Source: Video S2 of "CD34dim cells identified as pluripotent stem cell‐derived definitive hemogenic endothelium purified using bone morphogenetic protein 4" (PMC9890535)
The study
The authors differentiate human embryonic stem cells (lines CHA52, H1 and H9) through mesoderm using CHIR-99021, VEGF and BMP4, then culture them with BMP4 and blood cytokines. CD34+ cells are isolated with magnetic beads on Day 5 and kept in culture to test what they can become. Hemogenic endothelium is a transient endothelium considered a source of blood cells.

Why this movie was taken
It follows the living culture at a later stage, after Day 12, as a companion to a movie of an early stage. It is a single greyscale transmitted-light view with no fluorescent marker, so brightness does not report any protein. The cell line filmed is not stated for this movie. There are 172 frames; the frame interval and total duration are not given and no clock is printed. Scale bar 250 µm.

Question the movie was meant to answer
How do the cells in this culture behave after Day 12, in number, shape, attachment and movement?

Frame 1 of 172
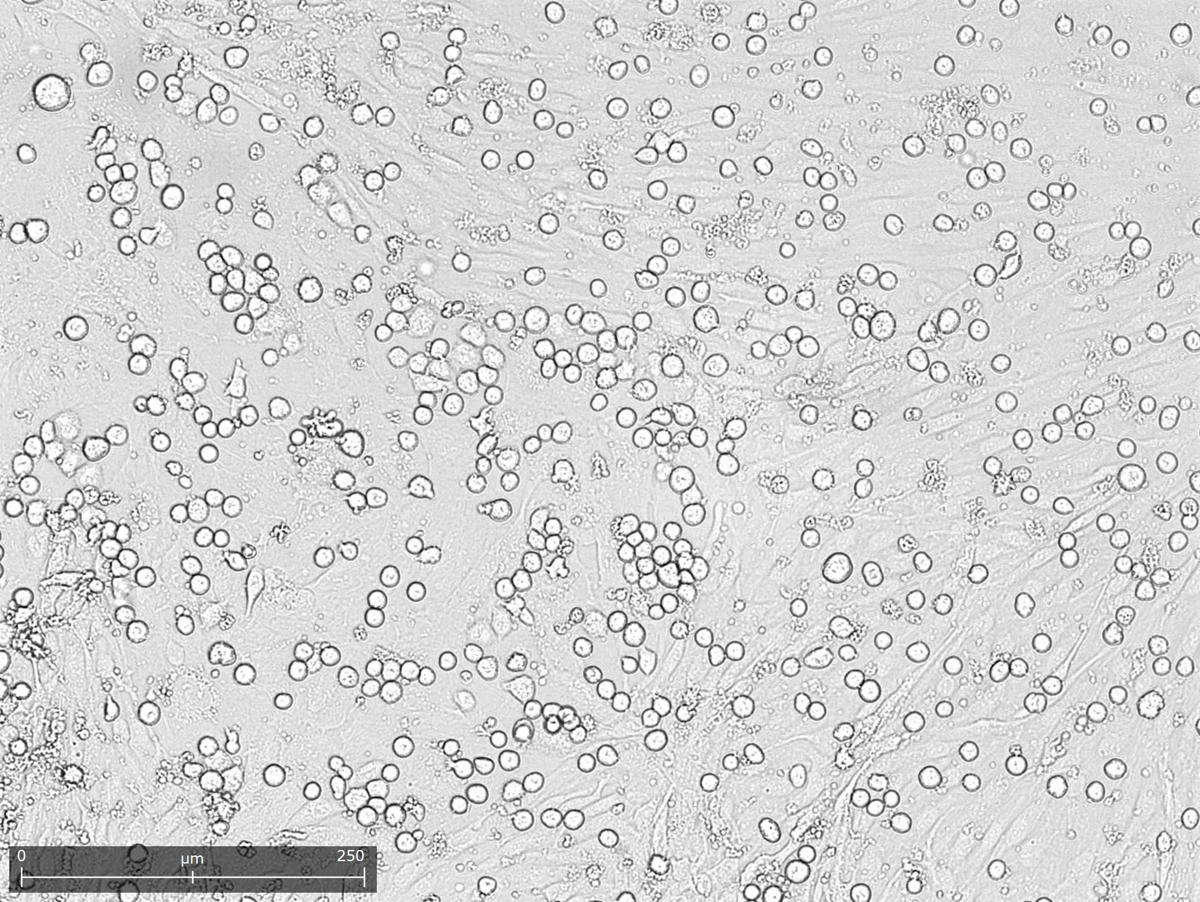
This culture has two compartments: a spread, adherent layer and a large population of round cells resting on or loosely attached to it. In hemogenic endothelium, known from embryos and other stem-cell cultures, a flat endothelial cell switches on a blood programme (RUNX1 is central), loosens its junctions and matrix contacts, rounds up and is released, the endothelial-to-hematopoietic transition. Cytokines then sustain survival and division of the progeny. By now that release has probably largely happened, so the movie tests what follows: whether the round cells multiply, move, re-attach or die.

The round cells already number in the hundreds, mostly about 15 µm across with smooth, sharply refracting edges, as expected of intact, weakly attached blood-like cells. Many sit in pairs, chains and small clusters, which could reflect recent division, mutual adhesion or shared attachment sites. A few are much larger, and others are teardrop-shaped or carry short protrusions, suggesting motility or partial attachment. Beneath them, thin, elongated cells lie aligned in sheets, probably stromal or endothelial, while scattered paler, flatter cells grip the substrate. Granular clumps suggest some cells have already died and fragmented. Shape alone cannot establish blood identity, and one frame cannot show where the round cells came from.

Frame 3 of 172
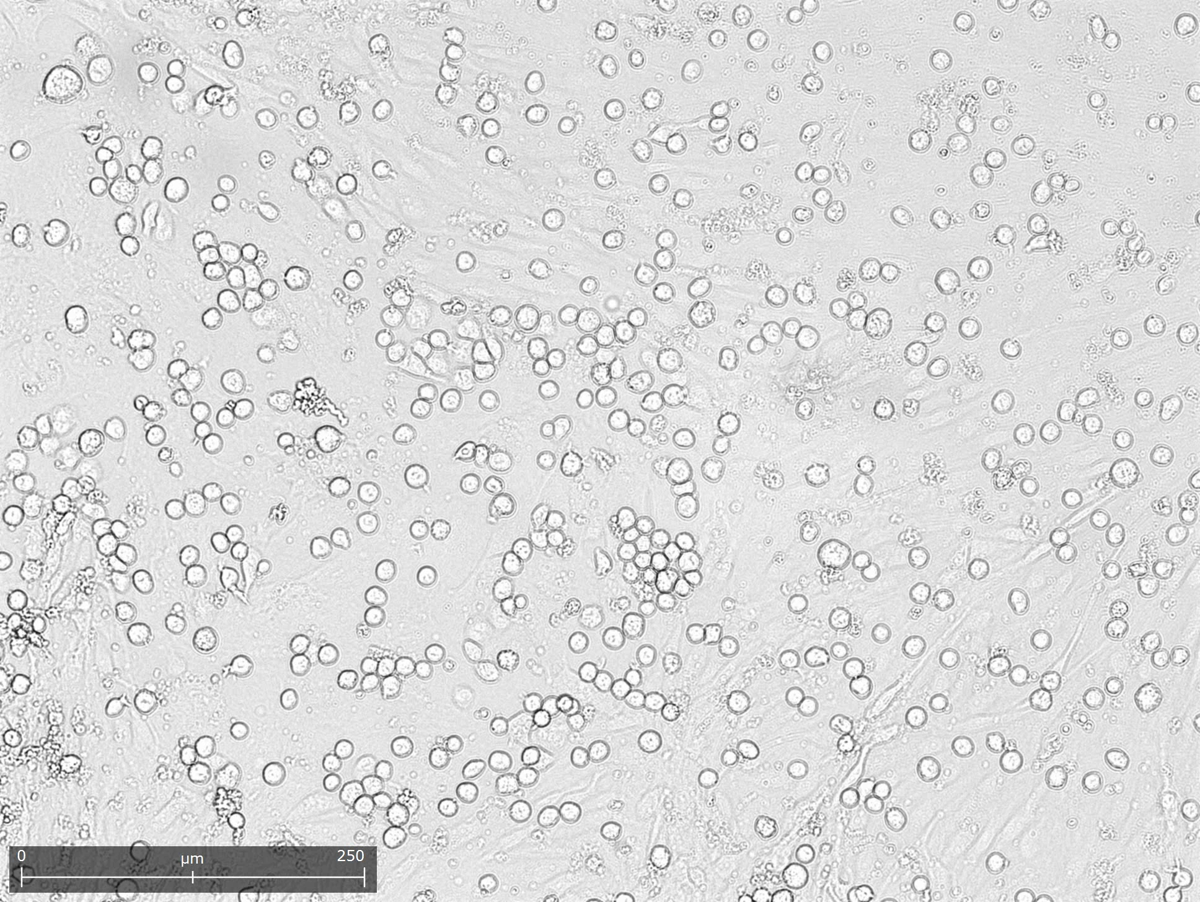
The culture now shows two kinds of mobility. Most round cells only shift by about a diameter or less and keep their neighbours: the short chains and pairs are still recognisable, and the densest central cluster settles from an overlapping pile into a flatter, closely packed patch. Free-floating cells would be scattered by the medium, so these are probably held by weak contacts with each other or the layer below.

A minority actively reshape. A spindle-shaped cell left of centre moves up against a small group of round cells, and near the top a compact angular cell becomes elongated with a long tapered process. Such rapid remodelling suggests actin-driven crawling, as in motile blood or macrophage-like cells, though identity is unproven. A granular clump and its large neighbour also shift and rearrange, perhaps because a living cell is pulling on the debris.

The aligned layer stays put, and no clear division or net gain in number is visible; the thinner cell rims probably reflect focus.

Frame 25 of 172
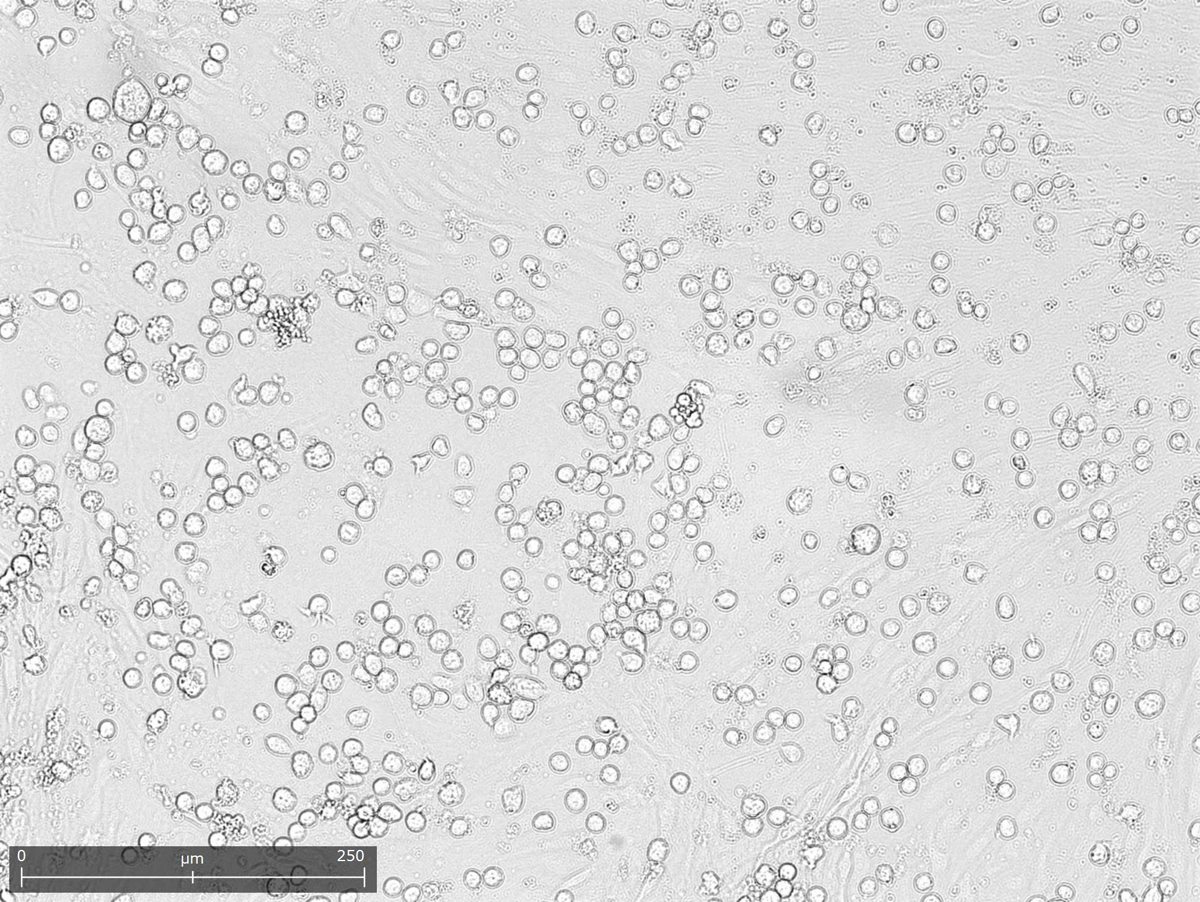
The round cells are dividing as well as exchanging partners. Right of centre, two smooth round cells each pinch into a touching pair of smaller cells around frames 6–7, and another does so around frames 10–11; the daughters stay side by side for several frames. A count of round outlines rises by roughly a fifth from frame 5 to frame 25, as expected of cytokine-supported blood-like progeny. Some of the pairs seen at the start are therefore probably sisters.

The contacts between cells are loose. The packed central group opens early and its cells join a band extending downward, while new clumps gather below and left of it and older chains break up. Because nearby cells take different paths over a stationary aligned layer, bulk flow alone is unlikely; weak, reversible adhesion with crawling probably explains it.

Above the centre, a patch of pale, flat cells gives way to compact and round ones, and one flat spindle-shaped cell there draws in around frames 9–11, so some adherent cells probably still round up. Other cells repeatedly become angular or spiky and round again. The large upper-left cell moves into a group of smaller cells. The granular clump travels upward, loosening and recompacting, perhaps pulled by attached cells, and a second clump appears right of centre.

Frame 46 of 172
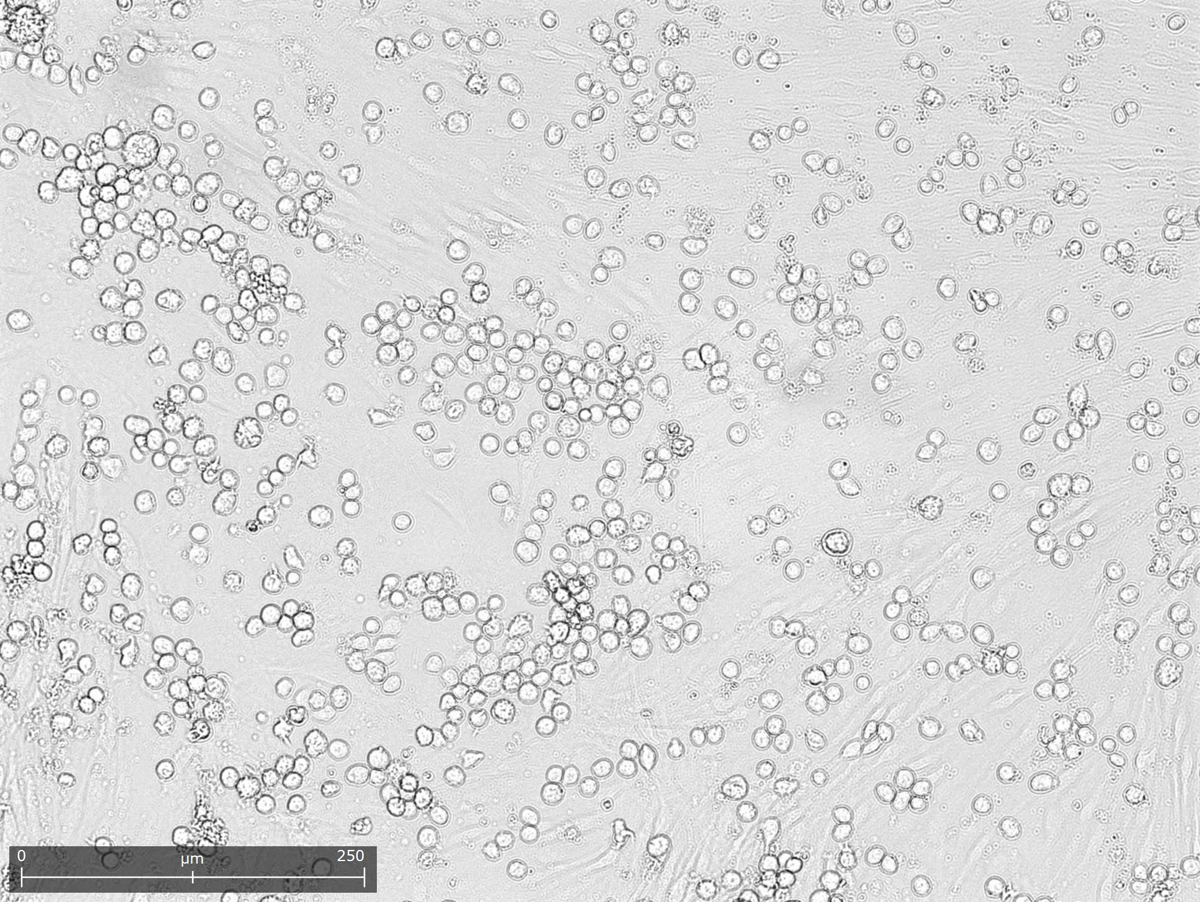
The large upper-left cell attempts to divide and fails. Around frame 40 its smooth outline breaks into several lobes, which look like separate bodies through frames 41–43; by frame 44 they have rejoined as one oblong cell, and by frame 45 it is a single, rounded cell again. Furrows that form and then regress leave all the chromosomes in one cell, so its ploidy has probably increased. Early megakaryocytes raise their ploidy this way, by furrowing and then regressing (PMC3021501), so this could be a megakaryocyte-like cell; no marker shows it. The large smooth cell right of centre also looks two-lobed at frame 45 and then single, though a neighbour crossing it is possible.

Ordinary-sized cells complete division: near the right edge and left of centre, round cells split into small pairs around frames 33–34. Round outlines rise by about a sixth, so the population is growing.

The cells also gather. The central band breaks into a broad upper patch and a lower group, which briefly packs into a pile, while others cluster beside the large upper-left cell. Reversible adhesion probably holds them. Left of centre, angular and spindle-shaped cells change outline around a small dark body; macrophage-like clearance is possible, but no engulfment is visible. The aligned layer stays in place.

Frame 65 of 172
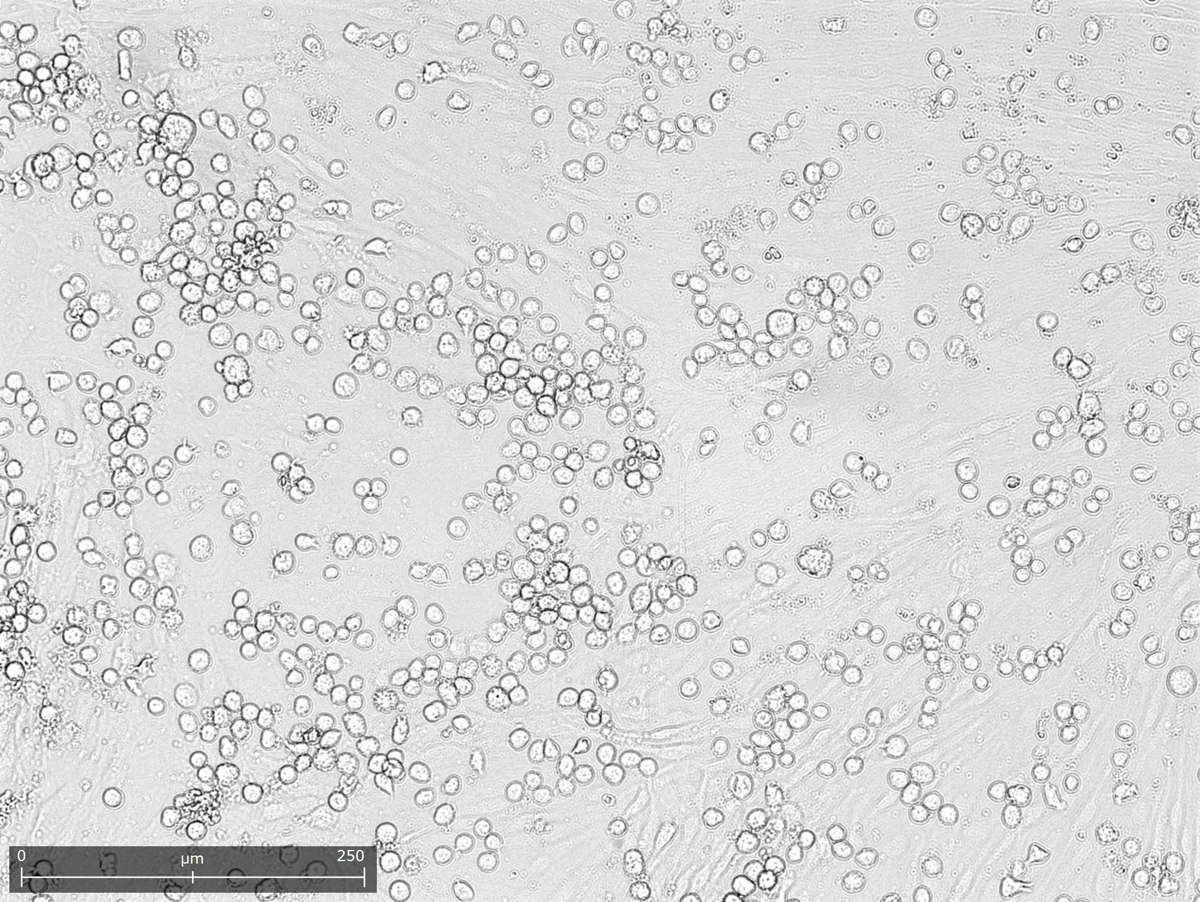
The round cells keep dividing while they regroup. Right of centre, one round cell becomes two-lobed and then a pair around frames 53–54, and another beside a larger cell splits around frames 62–63. Round outlines rise by about a tenth over the interval, so the fuller field reflects growth as well as movement.

Their clusters are temporary assemblies, not stable colonies. The tight group beside the large upper-left cell loosens, while many cells pack around the nearby granular clump, most clearly late in the interval. The upper central patch tightens into a partly stacked band, and cells right of centre join into an irregular chain around a large round cell. Weak adhesion, with gentle medium movement or pulling by motile cells, could explain this reversible crowding.

The large upper-left cell stays single and rounded after its failed division. The large cell right of centre is now lumpy and granular throughout, so it too has remodelled.

Left of centre, the small dark body drifts slowly upward as its partners change, and it ends within a compact knot of cells. This suggests that it sticks to cells that tow it, possibly as debris being sampled by macrophage-like cells, but no engulfment is visible. The upper-left clump remains conspicuous. The aligned layer stays anchored.

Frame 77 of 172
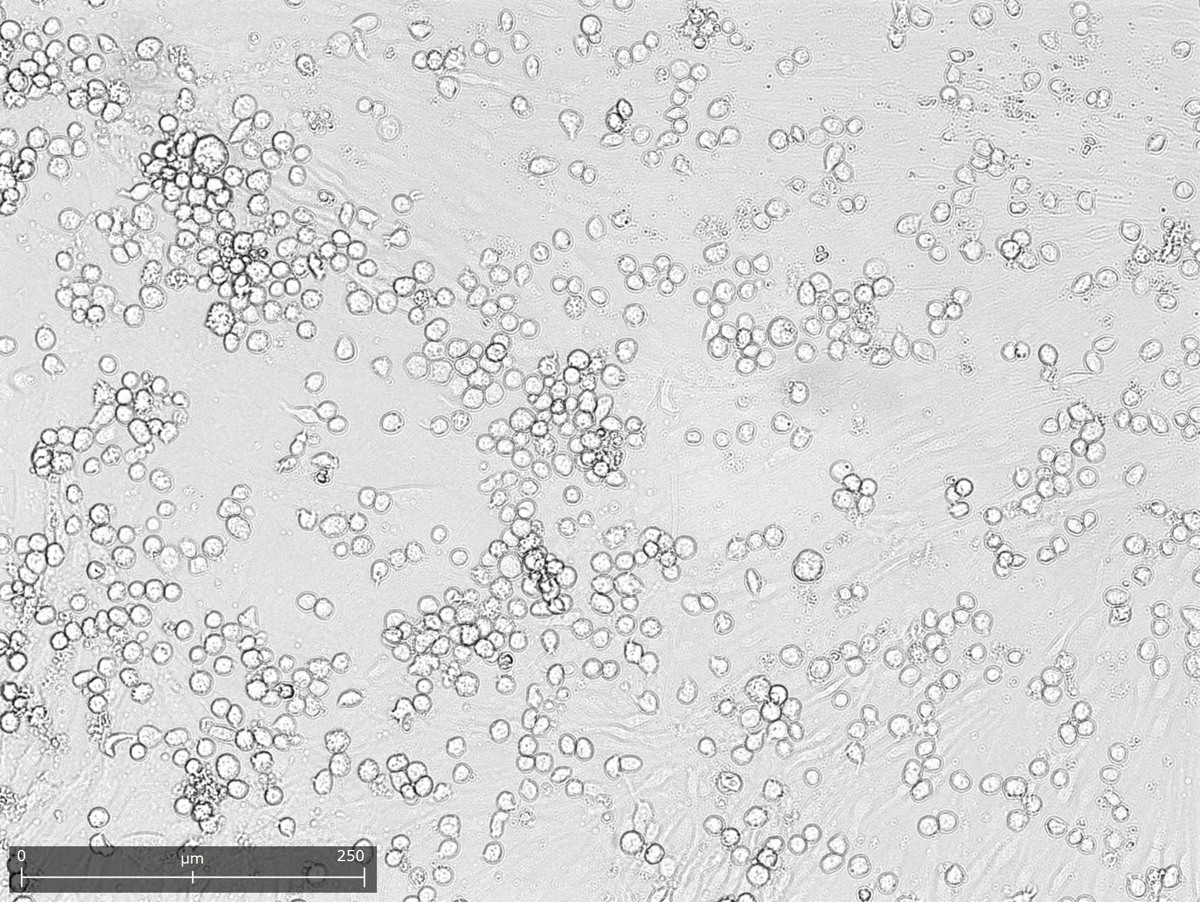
The round cells condense into tighter, partly stacked assemblies while they continue to multiply. Below the centre, one round cell cleaves into two touching daughters around frame 75, and round outlines rise by about 5%. Part of the crowding is therefore growth, though most of it is cells moving together.

The large upper-left cell shifts toward the granular clump as small cells pack along its flank, so two gatherings become nearly continuous. The upper central band likewise contracts downward into the dark-edged knot beside it. The lower central group does the opposite, splitting into a narrow stack and a looser patch. Weak adhesion, with cells pulling or drifting together, probably explains both outcomes.

Left of centre, the compact knot around the dark body falls apart early. The body then stays almost still while spindle-shaped cells touch it and leave, and shifts by about a cell diameter late on, when angular cells are again against it. This fits intermittent towing, but it is not engulfed. Right of centre, the large lumpy cell becomes rounder and smoother-edged, probably as its cortex tenses and its attachment loosens; it does not cleave here. The aligned layer stays anchored.

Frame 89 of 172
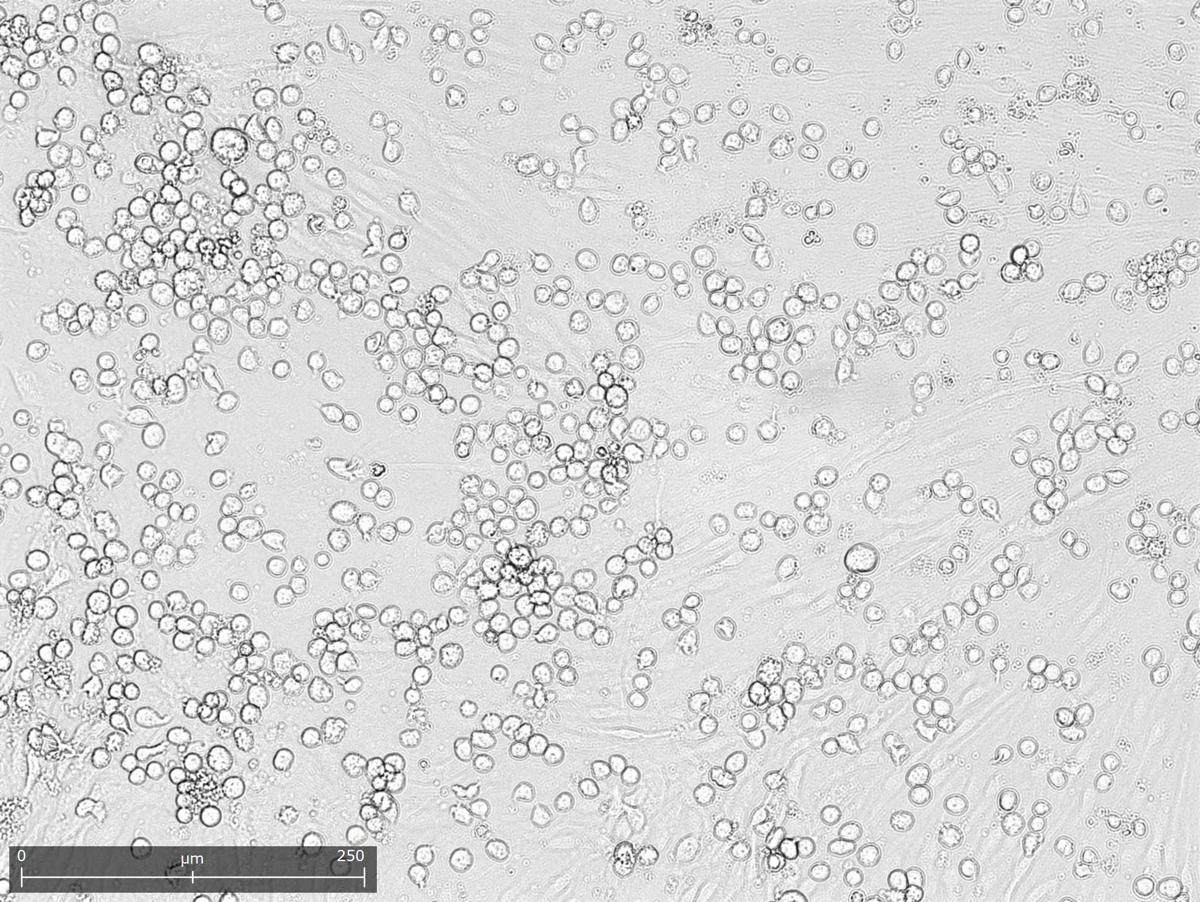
The round cells now mostly unpack, showing that even stacked groups are held by weak, breakable contacts, and they go on dividing. Single round cells split into smaller pairs at lower left around frame 83 and near the upper and lower centre around frames 84–85. Round outlines rise by about 5%, so the fuller field reflects proliferation as well as the exposure of hidden cells.

The crowd beside the large upper-left cell stays dense at first, then opens into a loose sheet with a temporary gap beneath that cell. The central groups briefly join into a continuous band, which then loosens, leaving a lower rosette. By contrast, the granular clump at lower left stays put with round cells packed around it, suggesting that sticky debris or a shared attachment site can retain them.

Left of centre, the dark body first stays near its spiky partners, then advances several cell diameters late on, with an elongated cell behind it. This suggests pushing or carrying as well as towing; engulfment remains unproven. The large smooth cell right of centre drifts about two diameters without cleaving, which fits weak attachment. The aligned layer remains anchored.

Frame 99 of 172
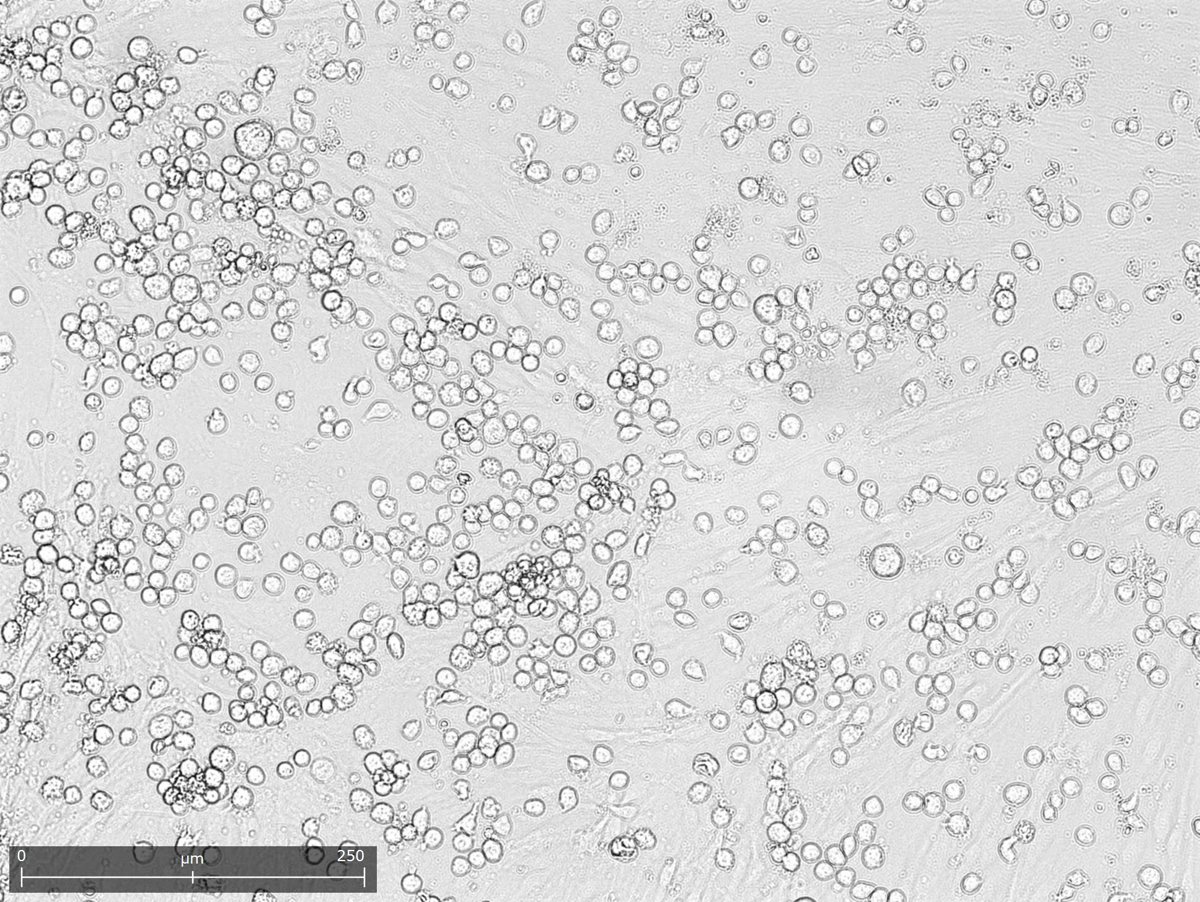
The round cells are condensing again after the last loosening, so adhesion and release appear to alternate rather than lead to one final arrangement. Right of centre, scattered arcs draw into a broad, mostly single-layered sheet, while a small stacked group near it comes apart. The lower central rosette stays tightly packed and a second compact rosette forms above it. Along the left edge, cells briefly line up over the elongated adherent cells, then spread out. Weak attachment to that layer may guide them, though crowding or local fluid movement could do the same.

The dark body travels several cell diameters across the clearing, with angular cells beside it early on, and ends at the margin of the central crowd. Carriage by motile cells remains plausible, but engulfment is not visible. The lower-left clump keeps its ring of cells, supporting retention by sticky debris. The large smooth cell drifts about one diameter without cleaving. The aligned layer remains anchored. Round outlines rise by a further few per cent, continuing the slow growth, although no single cleavage stands out clearly in this short interval.

